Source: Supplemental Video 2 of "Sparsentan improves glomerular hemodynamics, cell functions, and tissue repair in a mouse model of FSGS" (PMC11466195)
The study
The authors use intravital multiphoton microscopy of the exposed kidney in living, anaesthetised mice to compare sparsentan (a dual endothelin A/angiotensin II type 1 receptor antagonist) with losartan (angiotensin receptor blocker) and no drug, in healthy mice and in a model of focal segmental glomerulosclerosis.

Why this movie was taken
It belongs to the healthy-kidney experiments, in which endothelin-1 (ET-1, 50 ng/kg) was injected as a bolus into the carotid artery of Ren1d-GCaMP5/tdTomato mice. Green is the calcium sensor GCaMP5 (brighter when calcium rises); red is calcium-insensitive tdTomato. Both are expressed in renin-lineage cells, including arteriolar smooth muscle and mesangial cells. Grey is albumin–Alexa Fluor 680 in blood plasma. Single panel; labels mark an afferent arteriole (AA), which supplies a glomerulus, and distal tubules (DT). The drug group shown and the exact injection frame are not stated. Methods give 526 ms per frame for time series; no clock or scale bar is visible in the supplied frames.

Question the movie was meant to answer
Does calcium change in any of the labelled kidney cells around the ET-1 injection, and if so where, when and in what pattern?

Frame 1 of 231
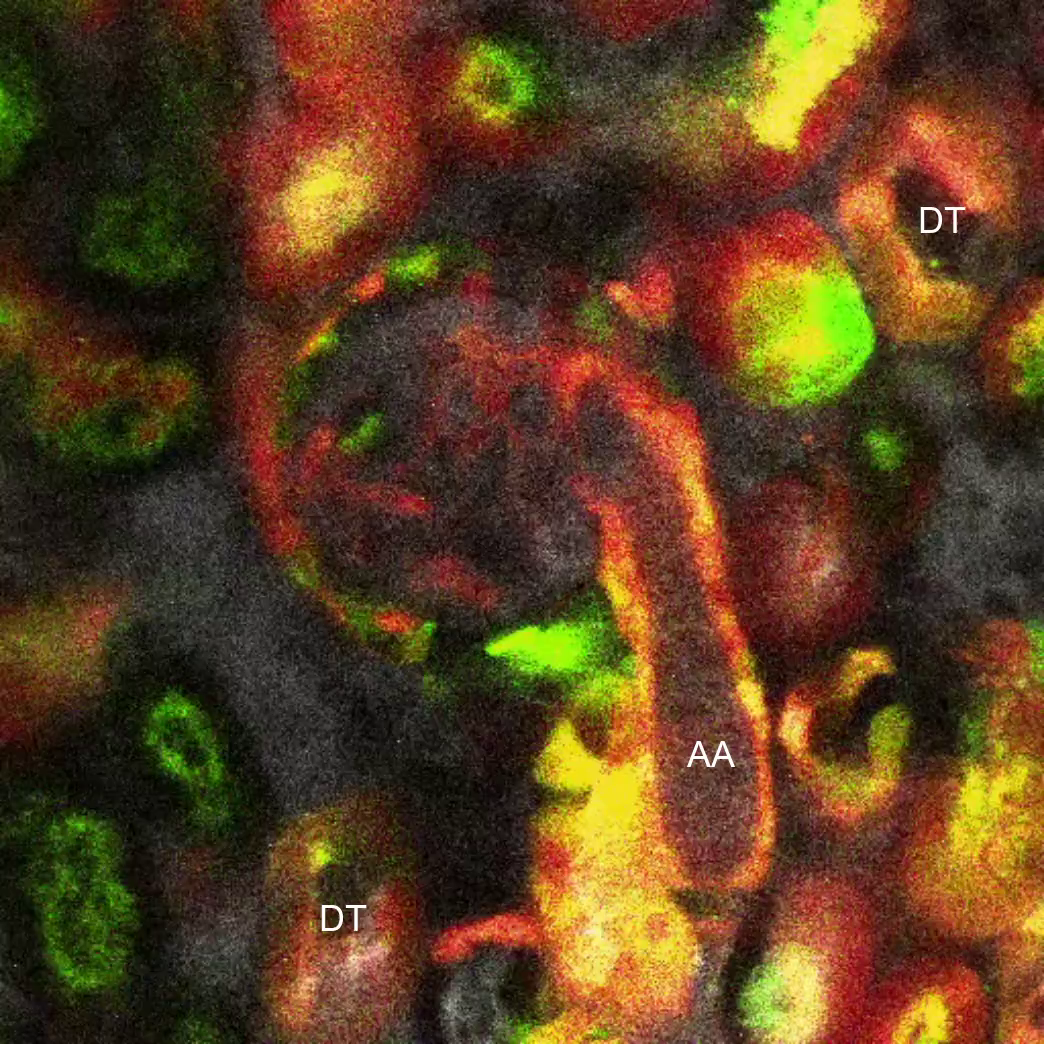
An afferent arteriole is feeding blood into a glomerulus, and its smooth muscle is the valve that sets filtration pressure. In this muscle, ET-1 acts mainly through ETA receptors, which couple via Gq to IP3-driven calcium release and calcium entry. Calcium–calmodulin then activates myosin light-chain kinase and the cells contract. Mesangial cells between the capillary loops carry similar machinery and can alter the filtering surface. The injected ET-1 tests whether, and in what order, these renin-lineage cells respond.

For now the arteriole looks relaxed: its lumen is wide and holds albumin-labelled plasma right up to the glomerulus. Its wall is dominated by tdTomato with only patchy GCaMP5, and the mesangial strands inside the tuft are likewise mostly tdTomato, consistent with low resting calcium. A few cells along Bowman's capsule, probably parietal epithelium of renin lineage, show more GCaMP5 signal, as does a cell beside the arteriole near the tuft.

The labelled distal tubules also show mixed signal, and several neighbouring tubular profiles are very bright. Some of that may be autofluorescence or uneven reporter expression, so brightness alone does not establish high calcium there. Changes over time within the same cell will be the real evidence.

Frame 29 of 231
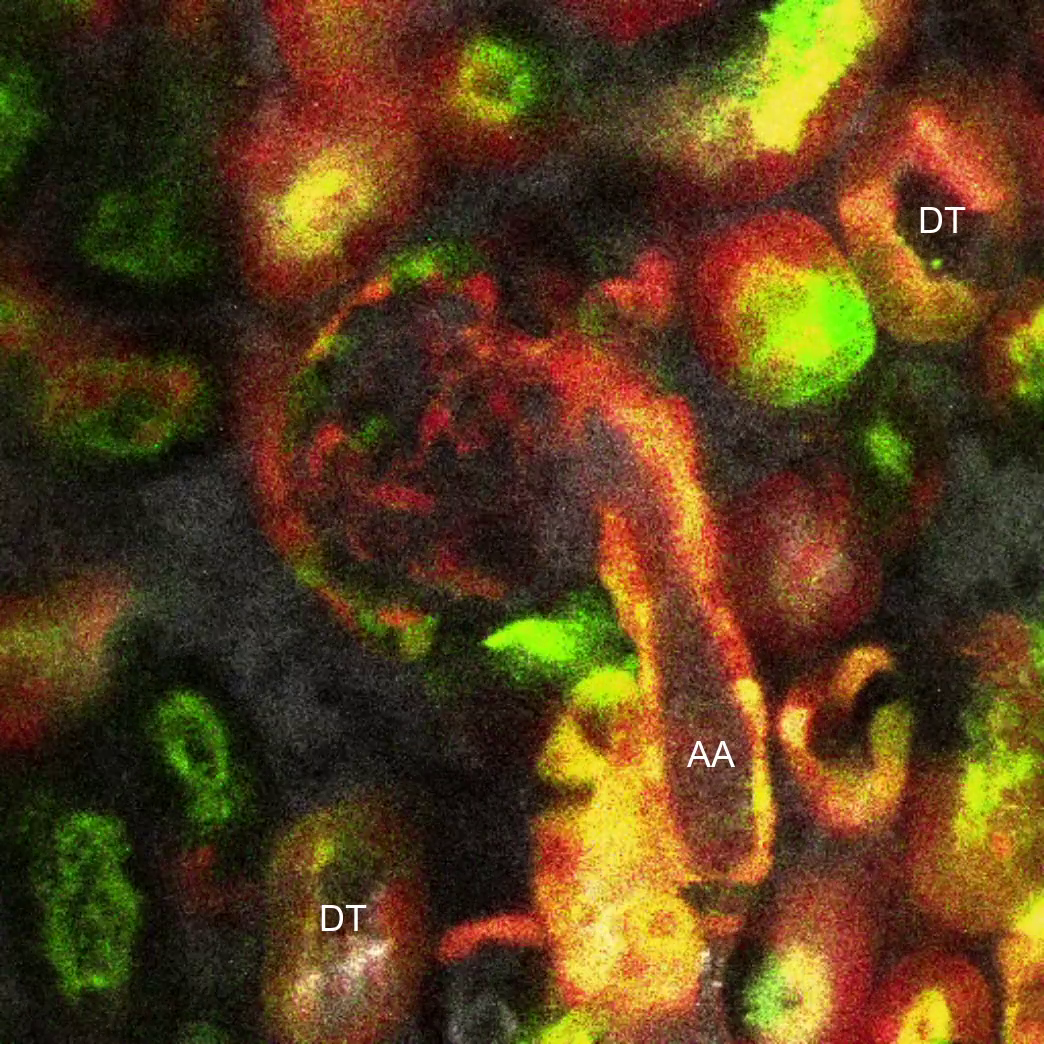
The smooth muscle at the glomerular end of the afferent arteriole contracts abruptly. For about 11 s the wall held steady. Then, within about 3 s, the terminal segment thickened inward and its lumen lost roughly 30% of its width, while the upstream lumen narrowed by only about 5-15%. GCaMP5 rises about a third in the thickened terminal wall, with tdTomato steady, and roughly doubles in a patch of outer wall at the far upstream end. Calcium is therefore probably rising as these cells shorten, and more strongly upstream than where the lumen closes most. That fits early ET-1 action through Gq-coupled receptors, although the injection time is unknown.

Inside the tuft, albumin signal falls by about a fifth and the mesangial strands are rearranged, as expected if inflow drops or the tuft pulls in. Plasma between the tubules dims in the same few seconds, so flow through the capillaries downstream may be falling too, though loss or dilution of the dye would look similar. The strands remain dominated by tdTomato, so no mesangial calcium rise is evident yet. A small shift of the tissue at the same moment could exaggerate the tuft change. The labelled distal tubules and the bright cell beside the arteriole show no clear calcium response.

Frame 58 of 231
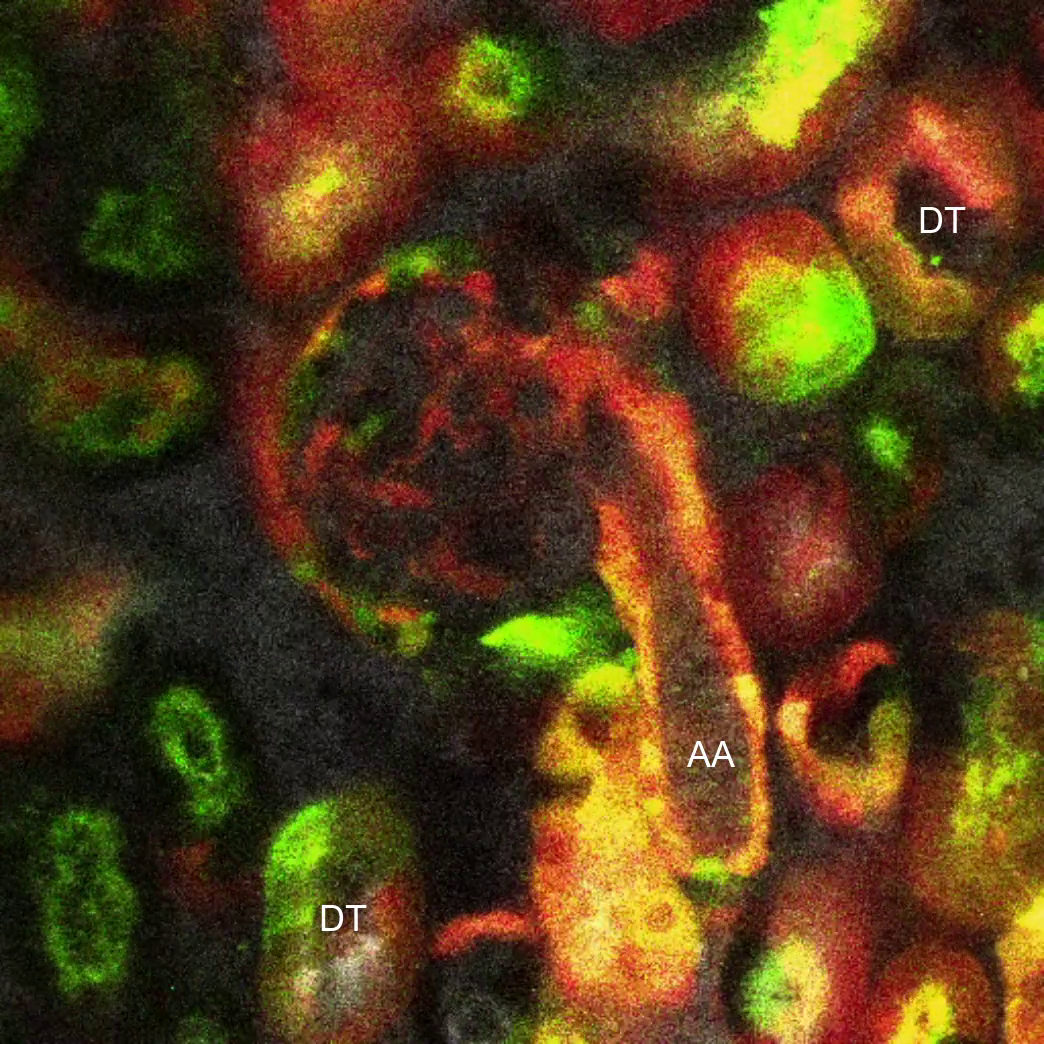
The far upstream muscle of the afferent arteriole fires the strongest vascular calcium signal so far. GCaMP5 in its outer wall climbs to about three times its resting level some 4 s into this interval, then fades part of the way within another 5-7 s, and a neighbouring patch at the far end begins to brighten repeatedly. The lumen there keeps narrowing. The glomerular end does not: it holds the width it reached before, with GCaMP5 only slightly raised. Upstream muscle is therefore plainly able to respond early. A release of stored calcium followed by weaker entry would give this peak and partial fall, while the glomerular end stays constricted on little visible calcium. Calcium sensitisation through Rho kinase, known in other vessels, could help hold it. Mesangial strands still show no clear rise.

Calcium also begins to rise in the epithelium of one labelled distal tubule, the one below the glomerulus. GCaMP5 starts up in a few cells along one side at the tubule's upper end about 7 s into the interval, is clear by 10 s, then extends along that wall over the next 5 s. The tdTomato signal changes far less, so a real calcium increase is likelier than a focus shift. The spread suggests neighbouring cells are recruited, perhaps through ATP or direct coupling. ET-1 acting on the tubule, altered tubular flow or spontaneous activity could be the trigger; the other labelled distal tubule stays quiet.

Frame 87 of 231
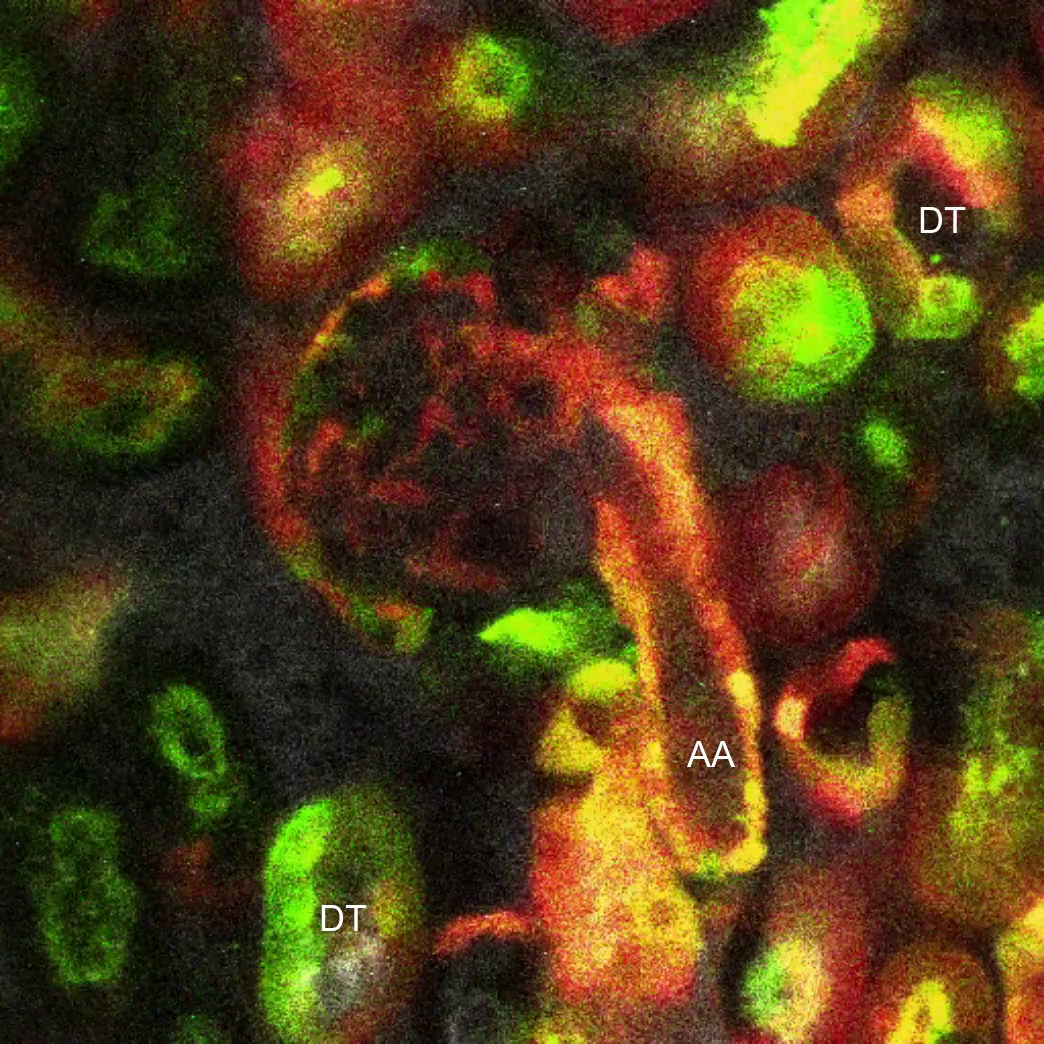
Calcium signalling now involves both labelled distal tubules. In the tubule below the glomerulus, the GCaMP5 rise spreads down the same wall over about 15 s until nearly that whole side is bright, while the opposite wall brightens only a little. Such slow, cell-to-cell progress fits relay by ATP or gap junctions, though cells responding at different delays could look similar. The other tubule responds in two separate patches of epithelium: its upper, outer wall begins to brighten about 5 s into this interval, and a cell at its lower end follows about 6 s later. Separate starting points in two tubules favour a shared trigger, such as circulating ET-1 or a change in tubular flow, over one local wave.

The afferent arteriole keeps constricting: its walls now almost meet just upstream of the glomerulus, the far upstream lumen also slims, and the remaining lumen carries less albumin signal, suggesting reduced plasma filling. GCaMP5 does not rise in the thickened terminal wall. It does rise at the far upstream end, in brief bursts that come several seconds apart in small groups of muscle cells. Repeated bursts of this kind are common when Gq signalling drives alternating calcium release and refilling, and they probably help keep the upstream wall shortening. Mesangial strands still show no clear rise.

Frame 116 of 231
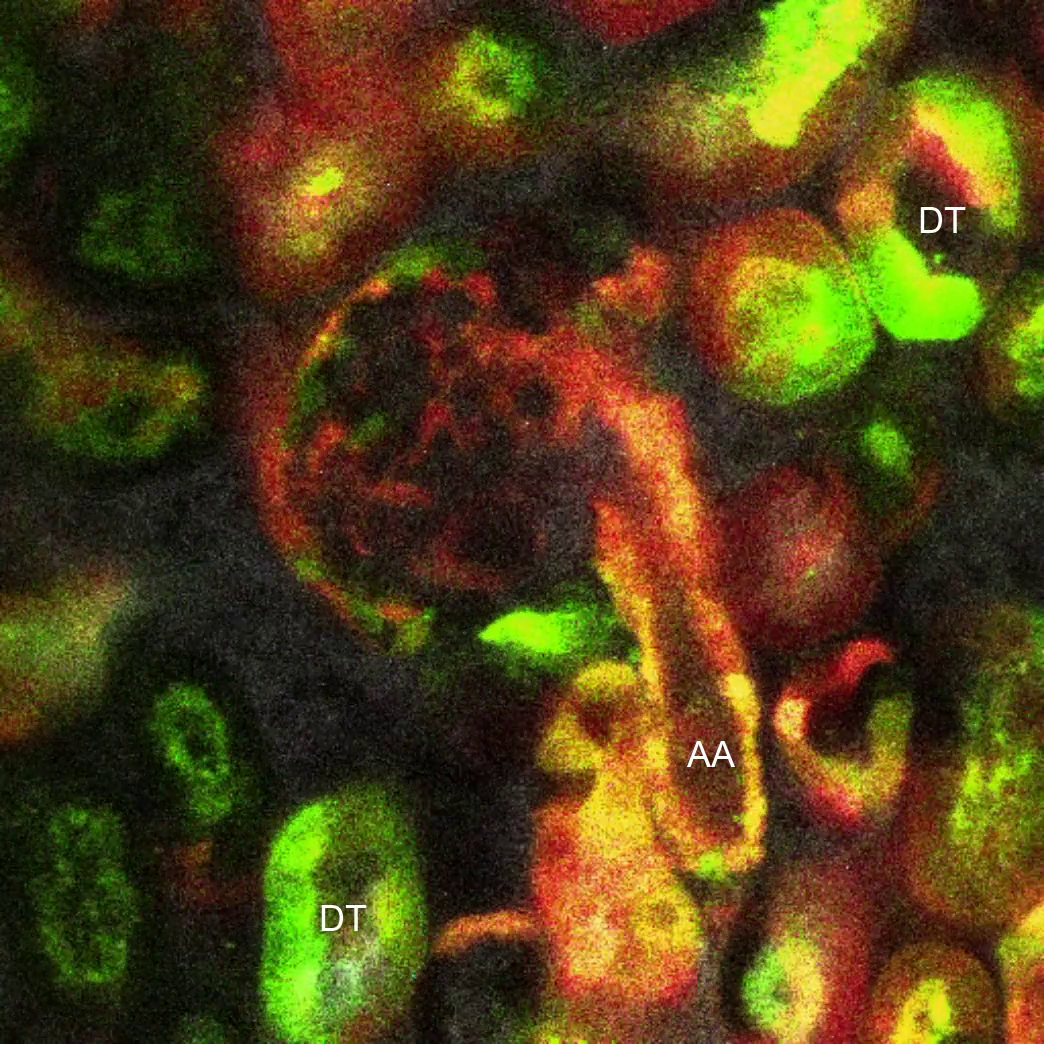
Calcium signalling now builds across both labelled distal tubules, and the cells that responded first stay high. In the tubule that joined last, the small responding patch at its lower end recruits the adjoining epithelium within about 5-10 s, and both then climb to intense GCaMP5 by the end of the interval. Its separate upper patch also brightens and extends along the outer wall, while a cell between the two stays dominated by tdTomato. So local relay probably spreads the signal within each patch, but not evenly around the tubule. In the tubule below the glomerulus, the opposite wall now brightens too. The first wall remains bright, which suggests sustained calcium entry after any initial store release. In the brightest patch the signal reaches the top of the display range, so oscillations there would be hidden.

The afferent arteriole links calcium to shortening in one place. About 2-5 s into the interval, a muscle cell on the outer wall between the label and the glomerulus flashes, its GCaMP5 rising by more than half. The lumen beside it narrows by about a sixth as it does so, and stays narrow after the flash fades. Far upstream muscle goes on bursting, while the closed glomerular end shows only steady, modest GCaMP5. Tone therefore seems to combine brief local calcium events upstream with maintained contraction downstream. Mesangial strands still show no clear rise.

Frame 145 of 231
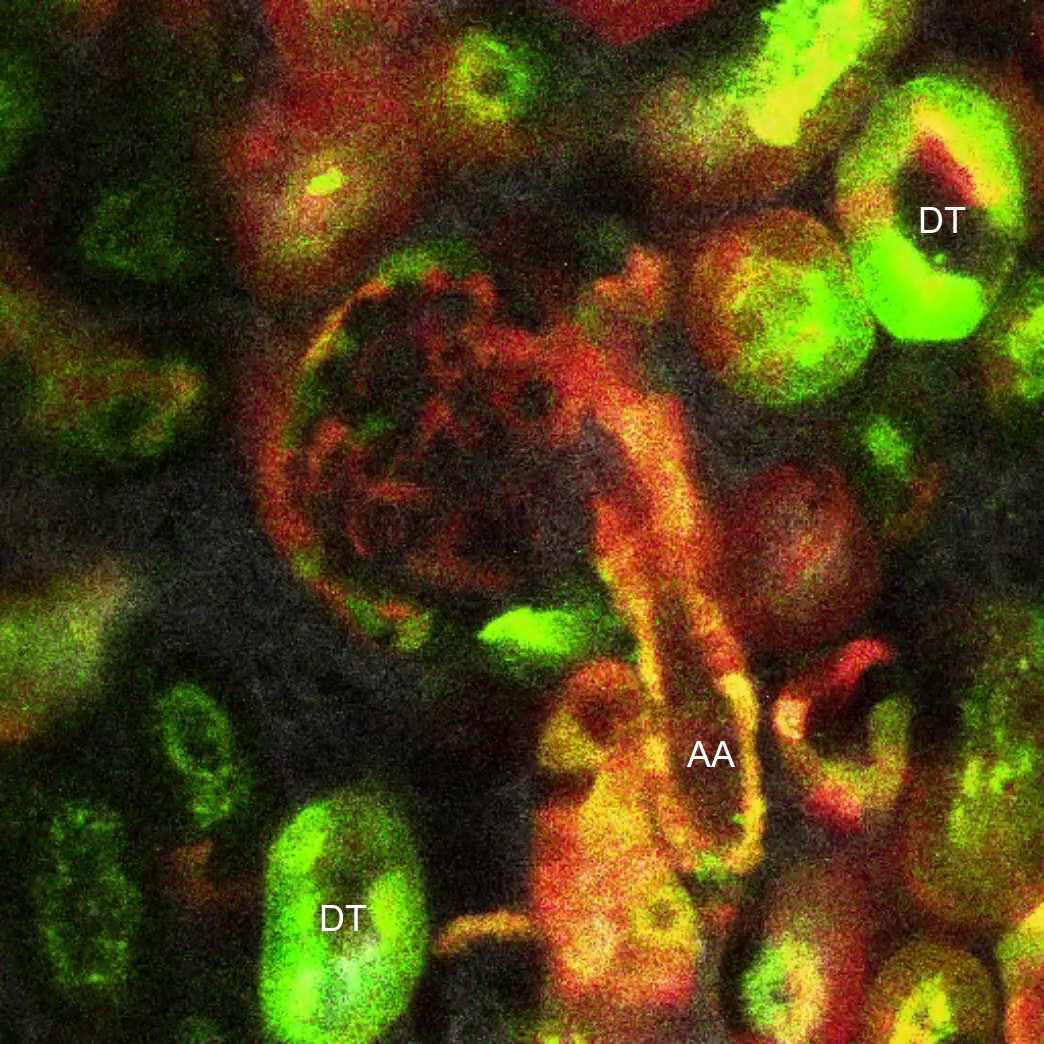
Calcium signalling is closing around the circumference of both labelled distal tubules. In the upper tubule, GCaMP5 spreads from the outer-wall patch across the top and down the opposite wall over about 10-15 s, while the intensely bright lower patch persists. Only a narrow, more slowly rising cell separates the two fronts on that side. Its lag fits uneven relay, or a cell with weaker responsiveness or less sensor. In the tubule below the glomerulus, the later-responding wall brightens steadily until nearly the whole ring is high. No cell in these two rings clearly returns to baseline, so calcium entry is probably replacing any initial store release. ETB receptors are found all along the renal tubule [PMC9965540], and in mouse distal convoluted tubule ET-1 restrains salt transport through them [PMC12925561]; these frames cannot identify the receptor.

One cell does the opposite. At the tip of a reporter-rich profile lying against the arteriole, probably a tubule, GCaMP5 falls to about a third of its level at the start of this interval while tdTomato drops far less. A cell with high resting calcium is therefore losing it, so the tissue is not simply brightening everywhere. Meanwhile a thin curved cell beside the lower tubule, and a cell cluster outside the tuft at its vascular pole, gain GCaMP5 slowly with steady tdTomato.

The afferent arteriole stays constricted and its terminal lumen tightens a little more, with modest wall GCaMP5 there and continued bursts at the far upstream end. Mesangial cells still show no clear rise.

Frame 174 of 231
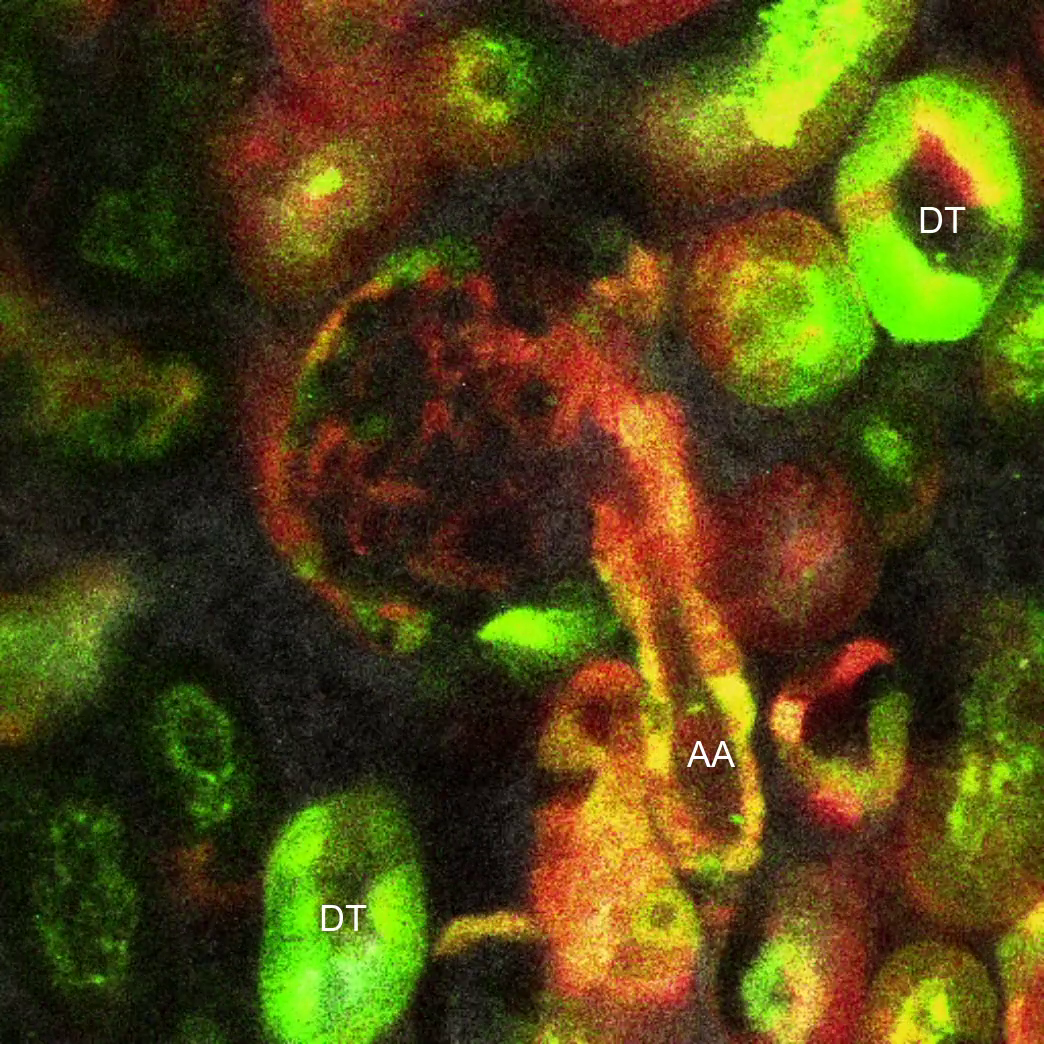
The afferent arteriole again raises calcium in its upstream muscle, and constriction there deepens. About 4-10 s into this interval, GCaMP5 brightens in the cells of the outer wall near the label, including the stretch that flashed earlier. The outer wall bulges inward as it brightens, the opposite wall flashes a few seconds later, and the lumen between them loses roughly another fifth of its width, linking calcium to shortening more directly here than at the glomerular end. The far upstream end also brightens in bursts that fade within seconds, so calcium is transient in some cells and longer lasting in others.

Upstream muscle has been signalling since the constriction began, so this is a further, larger event in an already active wall rather than the first upstream response. Gap-junction conduction between neighbouring muscle cells could recruit the two walls; conducted constriction of mouse afferent arterioles depends on connexins 40 and 45 [PMC7431600]. A myogenic response to pressure behind the narrowed end, or independent cell oscillators, remain possible.

In the upper distal tubule, the lagging cell goes on brightening gradually, nearly closing the ring; the lower tubule stays high. The curved cell and the vascular-pole cluster keep gaining GCaMP5. Mesangial strands still show no clear rise.

